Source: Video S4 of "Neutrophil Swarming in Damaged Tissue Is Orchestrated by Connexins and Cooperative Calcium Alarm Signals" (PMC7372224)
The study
The authors wound living, anaesthetised zebrafish larvae (about 3 days old) and film how neutrophils gather at the damage, asking which signals coordinate them.

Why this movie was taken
To test calcium and LTB4 (a lipid attractant) pathways with drugs. It is a series of clips separated by title cards. Neutrophils express GCamp6F (brighter when calcium rises); in clips 5-7 larvae may also carry tRFP-tagged 5-LO, an LTB4-synthesis enzyme. Clips 1-4: two-photon laser wounds at the caudal hematopoietic tissue/ventral fin boundary, with control (ethanol), 2-APB (blocks IP3-receptor calcium release), U-75302 (blocks LTB4 signalling) or SKF96365 (blocks plasma membrane calcium channels); 30 s per frame, 60 min, bar 50 µm. Clips 5-7: mechanical ventral fin wounds, spinning-disk, imaged from 15 min after wounding, bars 25 µm: A23187 (calcium ionophore) added 45 min into imaging, 30 s per frame; EGTA (calcium chelator) added at 40 min, 2 min per frame; NF279 (P2X1 ATP-gated channel inhibitor) given 1 h before wounding, 30 s per frame, control (Ctr) left, NF279 right. The exact clip order in this file is unsure.

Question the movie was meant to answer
Does each treatment change neutrophil calcium, movement or gathering at the wound, or 5-LO location, and if so how?

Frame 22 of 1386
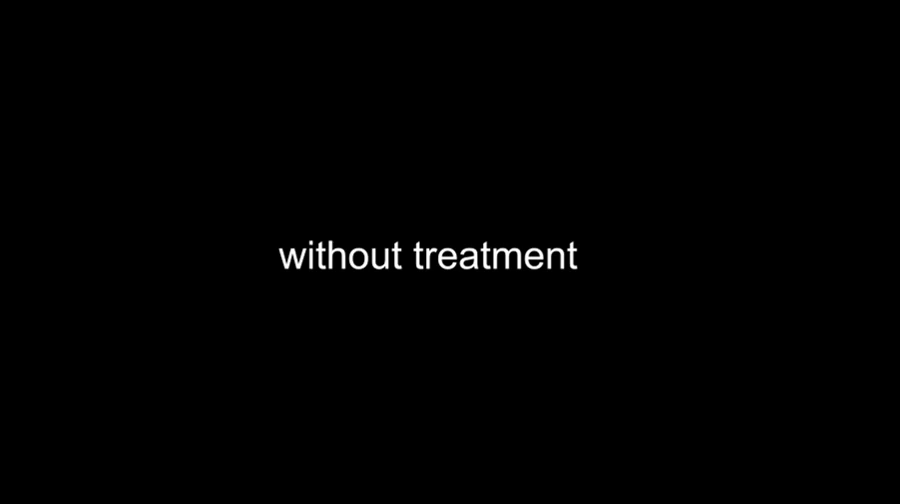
The system is the early neutrophil response to tissue damage in a zebrafish larva. At about 3 days, many neutrophils sit in the caudal hematopoietic tissue, a blood-forming niche beside the ventral fin, so a wound at that boundary lies within a short crawl of responders. From other work, damaged cells release cues such as ATP, and neutrophils polarise and migrate toward the injury. Some then amplify recruitment by making LTB4: raised calcium helps drive 5-LO to the nuclear envelope, where it begins converting arachidonic acid, and the secreted lipid draws in neighbours through their LTB4 receptors, which can build a dense swarm.

GCamp6F reports calcium inside each neutrophil. The drugs probe where that calcium comes from (IP3-receptor stores, plasma membrane channels, ATP-gated P2X1) and whether LTB4 signalling is needed downstream. If calcium drives relay signalling, blocking its source should dim the neutrophils at the wound and weaken clustering, while ionophore should raise calcium and perhaps relocate 5-LO.

No cells are visible yet: a card reading "without treatment" announces the undrugged reference, probably the control clip, so calcium activity, migration and clustering cannot yet be judged. That clip should set the baseline for comparison.

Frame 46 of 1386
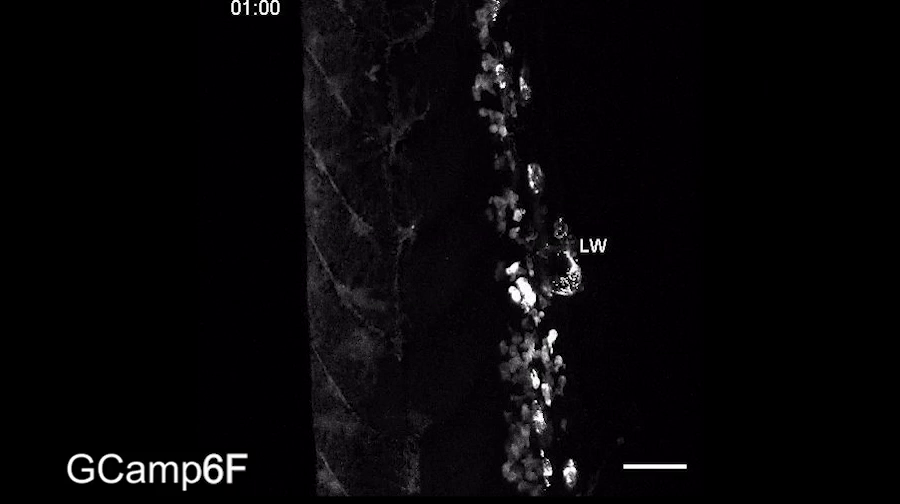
Within the first minute, neutrophils nearest the laser wound (LW) raise their calcium while still in the caudal hematopoietic tissue, before any visible gathering. At 00:00 most cells in this niche show weak GCamp6F and no wound is visible. By 01:00 a compact group just inside the wound is intensely bright, with scattered bright cells further along the niche and many others still dim. The signal is therefore strongest close to damage but differs between cells.

A rise this fast fits direct sensing of a rapidly spreading damage cue, probably ATP or another product of lysed cells, through channels or IP3-receptor stores. Relayed LTB4 seems less likely so early, but this clip alone cannot separate these routes.

The speckled bodies present before wounding are probably autofluorescent pigment cells, and the granular wound rim probably damaged tissue, so neither should be counted as neutrophil calcium.

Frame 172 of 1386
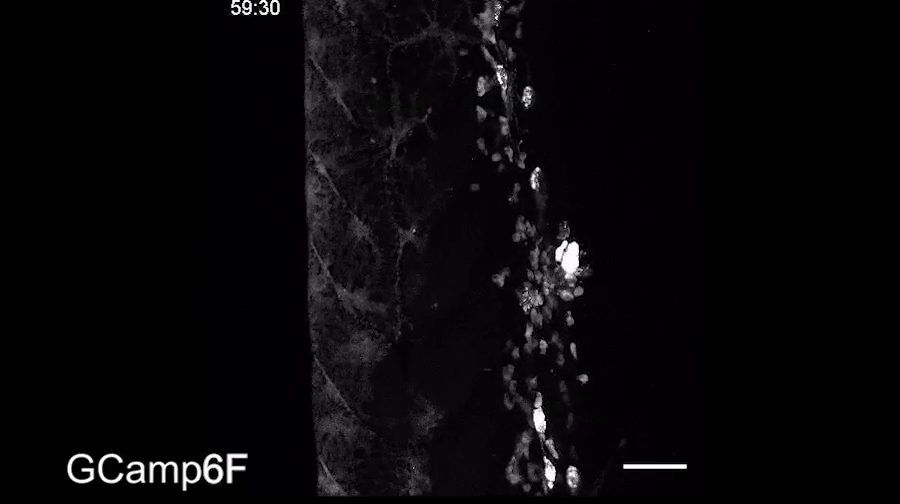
Over the hour, the undrugged neutrophils go from a brief alarm to local gathering, with high calcium later concentrated in a few cells in contact with the wound. The first-minute burst in the niche has largely subsided by about 03:00, so it was a transient response. From about 15:00 a bright, smooth-bodied signal appears in the damage, and from 21:00 to 59:30 a small group there stays calcium-high, dipping around 42:00 and then recovering, while dimmer neutrophils pack in on the niche side and the neighbouring niche thins.

Neutrophils can therefore crowd close to the wound without high calcium, which points to a contact-range trigger, probably ATP or debris from dying cells. These few cells could be the LTB4 source that draws in the rest, but LTB4 is not visible here, and calcium overload in dying neutrophils would look similar. Most persistently bright bodies further along the niche hardly move or change and are probably not responders. One about 120 µm away gains signal between roughly 09:00 and 21:00 and keeps it, so a calcium-high neutrophil may overlie a pigment cell there, away from the wound.

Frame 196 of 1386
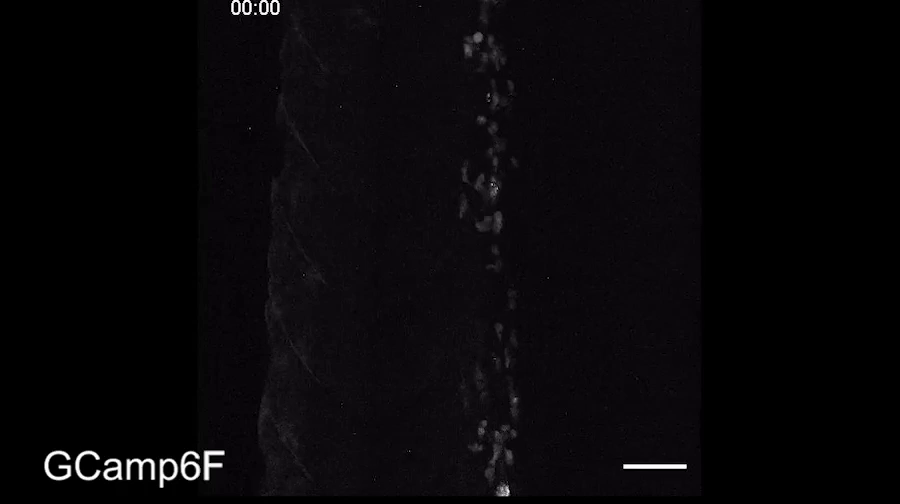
In this new larva, treated with 2-APB, the neutrophils are at rest: they lie in a loose file along the caudal hematopoietic tissue with weak GCamp6F signal, and at 00:00 there is no visible wound, calcium burst or cluster. The niche therefore still holds a pool of potential responders, so any later failure to gather could not be put down simply to a lack of cells.

Low calcium here says little about the drug, because most undrugged neutrophils were also dim at 00:00. The muscle beside the niche is faint too, so absolute brightness should not be compared with the end of the control clip.

The test is what follows wounding. If IP3-receptor stores supply the alarm, the first-minute burst should shrink; if they also feed the persistent signal at the wound, that should weaken, perhaps with the clustering. From other work, 2-APB also affects store-operated and TRP channels, so a block would not prove the IP3 route alone.

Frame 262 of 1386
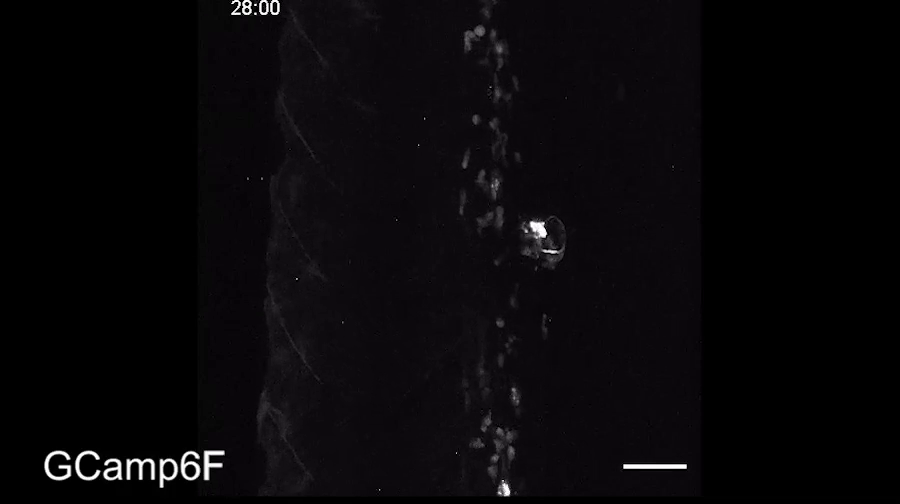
With 2-APB, the neutrophils give little early calcium alarm, yet strong calcium still appears later at the wound. At 01:00, cells along the niche brighten only slightly, if at all, unlike the control burst. This fits IP3-receptor stores feeding the first alarm, though this wound lies just outside the file of cells, so a weaker cue could contribute.

Neutrophils can still move: by 17:30 a few dim cells nearest the damage have left their places and lie between niche and wound, and by 22:00 another has crawled into the fin. At 22:00 a bright body appears at the wound's niche-side edge, and it is larger and brighter by 28:00, probably one or two arriving neutrophils. Their calcium may enter from outside, for example through ATP-gated channels, although an incomplete block or dying-cell overload could look the same.

Most niche neutrophils stay put and few dim cells pack around the bright one, so recruitment looks sparse so far. The granules and rim present from 01:00 are probably damaged tissue.

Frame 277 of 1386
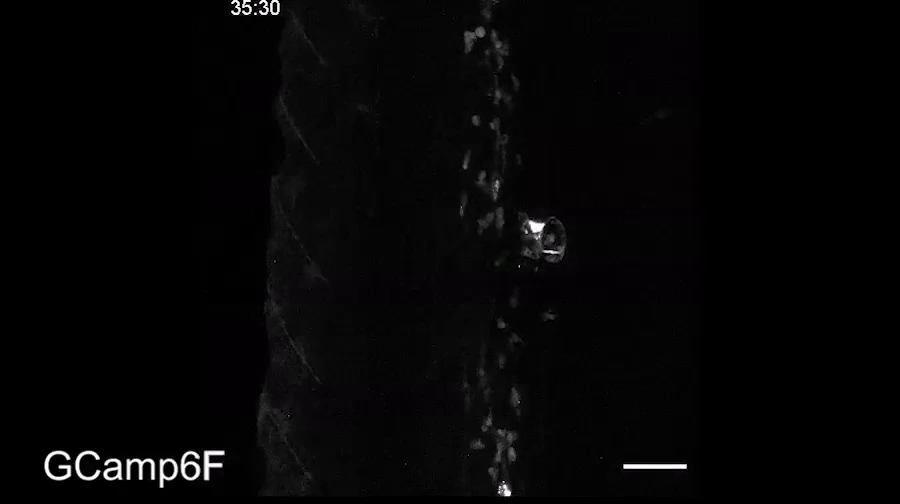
With 2-APB, calcium stays high in the one or two neutrophils at the wound, but this signal does not spread or bring in a crowd. The bright body holds its place on the niche-side edge from 28:00 to 35:30 and becomes somewhat more compact and angular. Calcium held for minutes implies continued entry or failed clearance, so it could be sustained activation or overload in a dying cell.

A second, dim body, probably another neutrophil, lies inside the wound itself from about 28:00 and shifts within it through 35:30 without brightening. Being within damaged tissue is therefore not enough for an immediate calcium rise. The dim cell in the fin goes from elongated to bent to short, yet gains almost no ground toward the damage, so its motor machinery works but its guidance is probably weak, while most of the file stays put.

High calcium in a contact cell therefore is not enough for visible swarming here. Relay output may be reduced, although the wound's position and too few calcium-high cells could also explain it.

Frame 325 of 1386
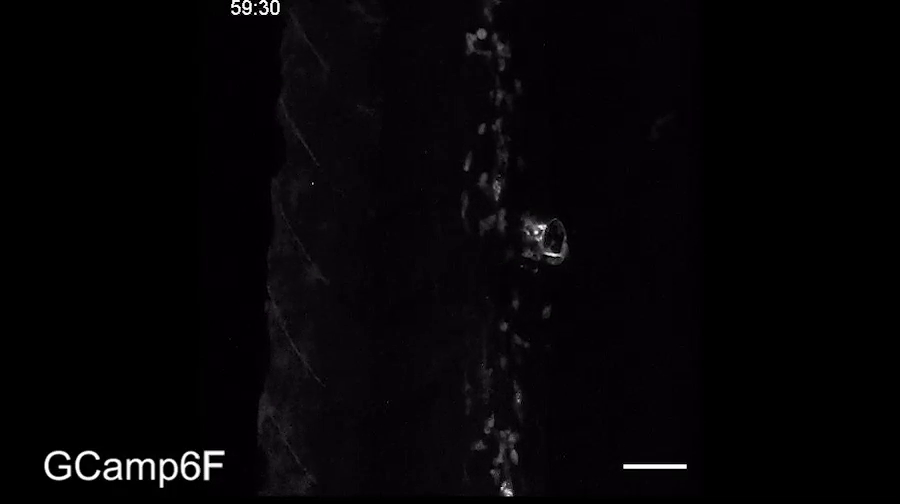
With 2-APB, calcium at the wound rises in one cell after another but no dense cluster forms. The compact contact signal on the niche-side edge persists to about 44:30 and is gone by 47:30. The small bright spots left there match, in shape and position, the granules present since 01:00, so they are damaged tissue that the neutrophil had covered. The cell therefore lost its calcium, left or moved out of focus, and nothing here shows that it broke up.

As that signal ends, a second one flares along the wound's lower rim from 41:30 to 46:00, over the thin bright line that was there from the first minute. It fades by 47:30, returns around 52:00–55:00 and is gone by 59:30. This is probably a neutrophil flattened against the damage, perhaps the dim one that had entered the wound, with calcium rising in episodes of a few minutes.

The niche file barely changes, and the fin cell rounds up without approaching. A little dim material lies beside the contact site, but few neutrophils pack in, unlike the control. This is consistent with 2-APB weakening the early alarm and later recruitment. One larva, with a wound further from the niche cells, cannot establish that IP3-receptor release is the cause.

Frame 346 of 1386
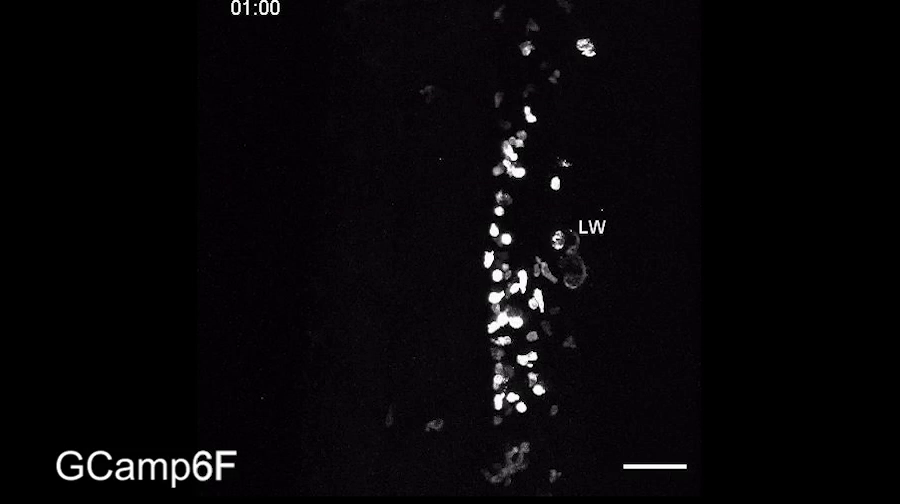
With U-75302, neutrophils still mount a strong calcium alarm, so signalling through the LTB4 receptor is probably not needed for this first response. At 00:00 the niche cells show weak GCamp6F, but by 01:00 many are intensely bright for roughly 100 µm along the niche in each direction from the wound, while cells at its far ends stay dim. The pre-existing speckled bodies hardly change, so this is a real calcium rise rather than a brighter display.

The limited range and speed fit a damage cue, probably ATP, spreading from lysed cells. Yet a few elongated cells close to the wound remain dim, so distance alone does not set the response; these may be less sensitive or a different cell type.

This wound also lies outside the main file, at a distance similar to the 2-APB wound, which makes position a weaker explanation for that muted alarm. Whether these alerted cells can gather without LTB4 signalling is still open.

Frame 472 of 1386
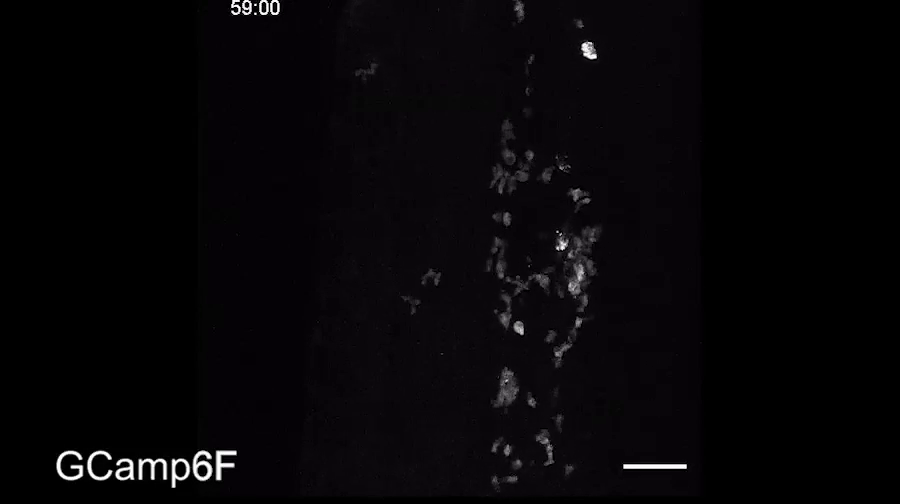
With U-75302, the alerted neutrophils can still migrate and gather, and the cluster grows, but it stays loose and mostly low in calcium. The alarm is mostly over by 03:30 across the niche, so recovery from it does not depend on LTB4 signalling. Dim cells reach the wound rim by 17:00 and form a compact group there by 27:30, while the niche beside it thins. Gathering therefore follows the calcium burst rather than accompanying it.

From 29:00 to 59:00 the area this group covers increases by roughly 40%, partly because cells are added and partly because they spread out, with others strung along the fin beside it. From about 47:00 one or two cells inside reach high calcium, strongest around 53:00–56:00 and weaker by 59:00. The calcium-high area stays well below that of the control's contact group and comes later; the speckled body beside the wound is probably pigment.

Direct wound attractants, perhaps chemokines, probably bring these cells in, while LTB4 may help start the contact calcium early, sustain it or hold the cluster together. Incomplete receptor block, or fewer dying cells at this wound, could also explain the result.

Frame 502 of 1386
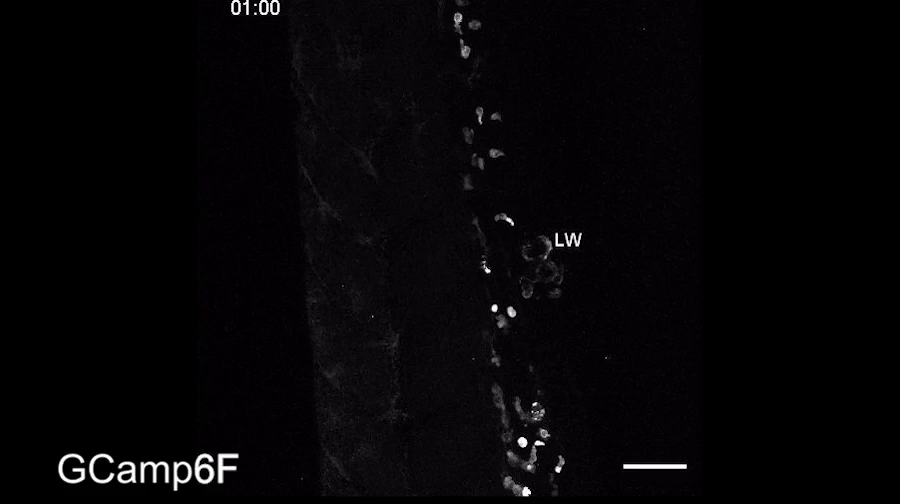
With SKF96365, a new larva, the first calcium alarm looks patchy: a minute after wounding, only a few neutrophils near the damage have high calcium while most of the niche file is dim. A curved cell beside the wound is bright mainly at one end, and two compact, rounded cells lie bright about 30 µm away. Other bright cells sit more than 100 µm along the niche, so calcium does not fall off simply with distance, and some of these may have been bright before wounding or may be pigment.

This is sparser than the burst under U-75302, which would fit plasma membrane channels amplifying the alarm, with store release perhaps still raising calcium in some cells. Fewer responders near this wound could look the same, and without a pre-wound view the rise cannot be measured.

The dim ring-like wound outlines are probably damaged tissue. No cluster has formed, as expected this early; the key test is whether contact cells later sustain calcium, which should depend most on entry.

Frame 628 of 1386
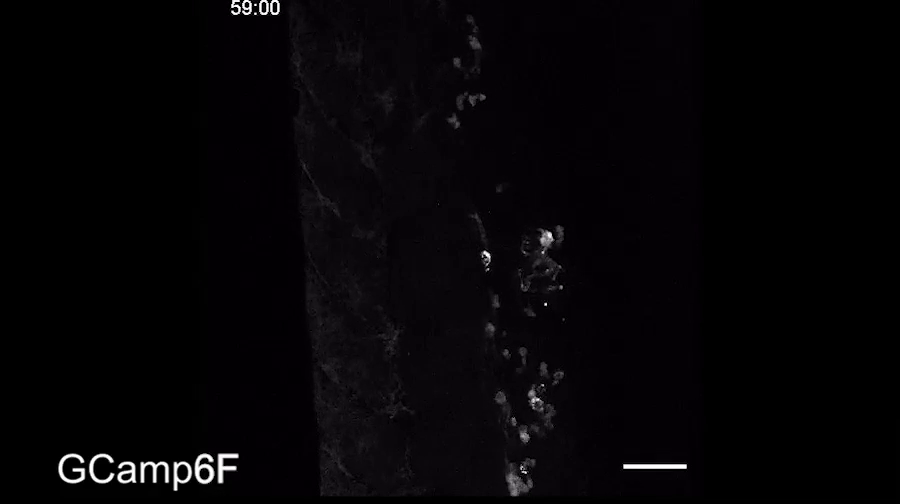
With SKF96365, individual neutrophils still reach high calcium at the wound, and one of them appears to break apart there, but they do not build a cluster. The first-minute signal has already faded by 02:00, both beside the wound and in compact cells further along the niche, so most of those bright cells were in a real, transient alarm; the persistent speckled bodies are probably pigment.

A few dim neutrophils lie between niche and wound by 17:00. A bright body appears on the wound's fin-side edge at about 23:00 and persists, with fluctuations, to 56:00. A second body flares inside the wound at 42:30, is smooth and oval at 48:30, becomes a crescent by 53:00, and by 54:30–56:00 divides into bright pieces that scatter up to about 35 µm away; little remains by 59:00. This looks like fragmentation of a calcium-loaded neutrophil. In other zebrafish wounds, pioneer neutrophils shed cytoplasmic and DNA-containing fragments at the start of swarming (PMC8298094), but no DNA or death marker is present here.

Many other cells spread into the fin roughly 70–120 µm along from the wound without converging, so they can move but seem poorly guided. Reduced calcium entry may weaken relay signalling, though few nearby responders could also limit gathering.

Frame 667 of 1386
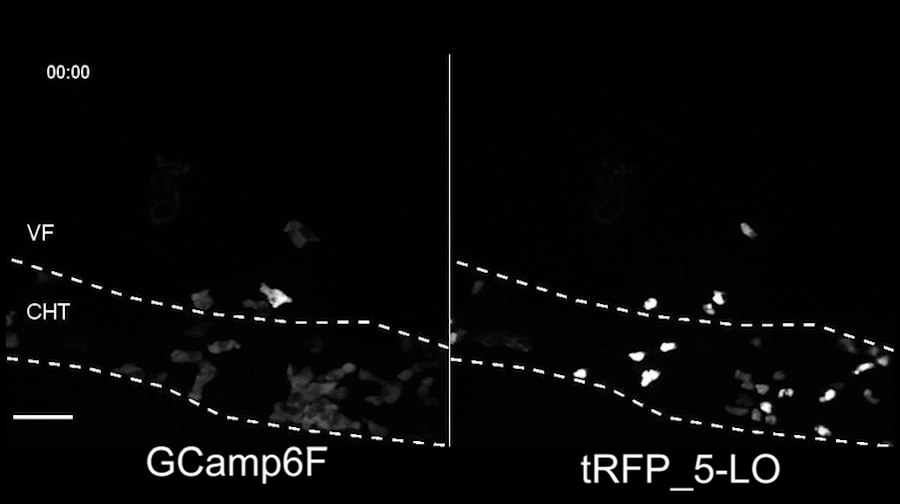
In this new larva, about 15 minutes after a mechanical fin wound and before any ionophore, most neutrophils have low calcium and hold 5-LO in a compact central store. Many still sit in the caudal hematopoietic tissue (CHT), while a few have entered the ventral fin (VF). One of these, just outside the niche, has clearly higher GCamp6F signal than its neighbours, so calcium activity is confined to single cells at this moment.

The tRFP_5-LO patches are smaller than the GCamp6F-filled cell bodies, which suggests that the enzyme is mostly inside nuclei. From other work, raised calcium moves 5-LO to the nuclear envelope, where LTB4 synthesis starts. No clear rim is visible, even in the calcium-high cell, although a rim could be missed at this resolution. 5-LO brightness differs between cells, probably through uneven expression.

A23187 arrives at 45 minutes. If calcium is sufficient, GCamp6F should rise broadly and 5-LO should shift from filled patches to rims.

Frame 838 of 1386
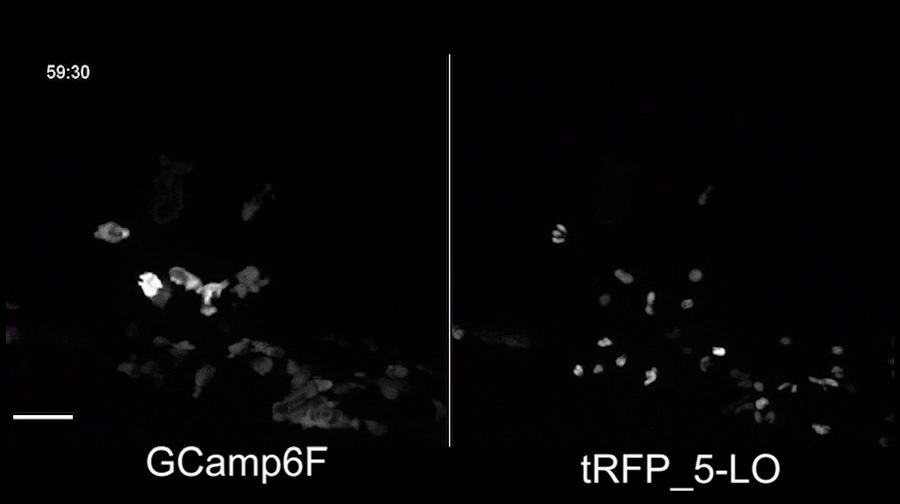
Before ionophore, neutrophils entering the fin raise calcium one by one. Two flare together just outside the niche by 08:30 and a third nearby by 14:30; they later weaken at different times, while most niche cells stay dim. Many of the calcium-high cells are rounded and lobed rather than elongated, and barely advance, so high calcium here probably accompanies arrest or activation rather than fast crawling.

The outermost body appears to form when a calcium-high body and a dim, round one touch at 40:00; they overlap by 44:30, as the bright part wraps around the dim. Its 5-LO separates into pieces between 41:30 and 44:30, before A23187 is added at 45:00, and remains as separate bars. Two touching nuclei, or one cell engulfing another, could therefore look like 5-LO moving to the envelope of a lobed nucleus, and the drug cannot be the cause.

A23187 has not produced a uniform calcium rise by 59:30. One fin cell becomes intensely bright and its neighbours remain moderate, so the drug may be reaching cells slowly or unevenly. General 5-LO dimming is probably bleaching. The caption announces a recruitment wave at 57:30; so far, some niche neutrophils lengthen and shift toward the fin border, but few newly enter the fin.

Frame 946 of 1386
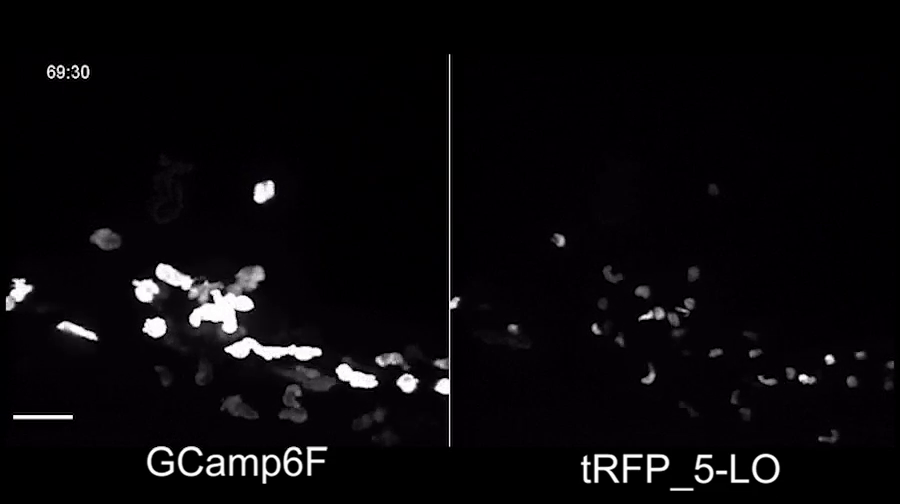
After a lag of roughly 20 minutes, neutrophils switch to high calcium in large numbers while a group of them moves from the niche into the fin. Several dim cells leave the niche border by 62:30, brighten at 64:00–65:30 as they near the fin group, and join it by 67:00. Calcium then rises along the fin-side file of the CHT, and the packed cells behind it thin out.

This delayed, fin-to-niche sequence, with many deeper cells still dim at 69:30, could reflect slow A23187 penetration from exposed fin tissue. Relay from the first calcium-high fin cells could also contribute, and may explain the directed movement.

The distal fin cell rounds as its calcium climbs, but other bright cells are elongated, so high calcium does not always mean arrest. 5-LO forms crescents in several cells, including one that is calcium-low, so envelope translocation is not clearly shown. The outermost cell, meanwhile, loses calcium and its separated 5-LO bars become compact.

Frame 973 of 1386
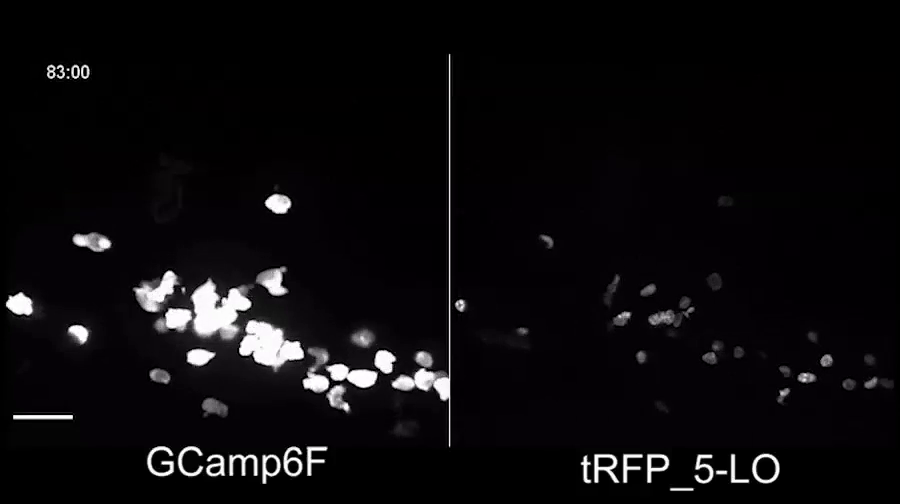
Ionophore-exposed neutrophils now hold high calcium, round up and pack together, forming a second cluster at the niche border beside the fin group. The stretched, calcium-high file separates into rounded cells by 75:30, and these close into a tight clump by 78:30–83:00, so cells with sustained calcium can still make short moves. Recruitment also continues from deeper in the niche: one dim cell brightens by 81:30 as it approaches the clusters, another flares by 83:00 near the file, and few dim cells remain behind them.

Brightening on approach fits local relay, perhaps LTB4 or ATP from clustered cells, although slow drug penetration would also light deeper cells later.

5-LO crescents give way to rounder patches, several with a brighter edge or speckles. This suggests nuclear rounding and perhaps envelope translocation, which is stronger support than before, though fading signal limits the reading. One fin-side neighbour becomes ragged and less uniformly bright, possibly from calcium overload or spreading.

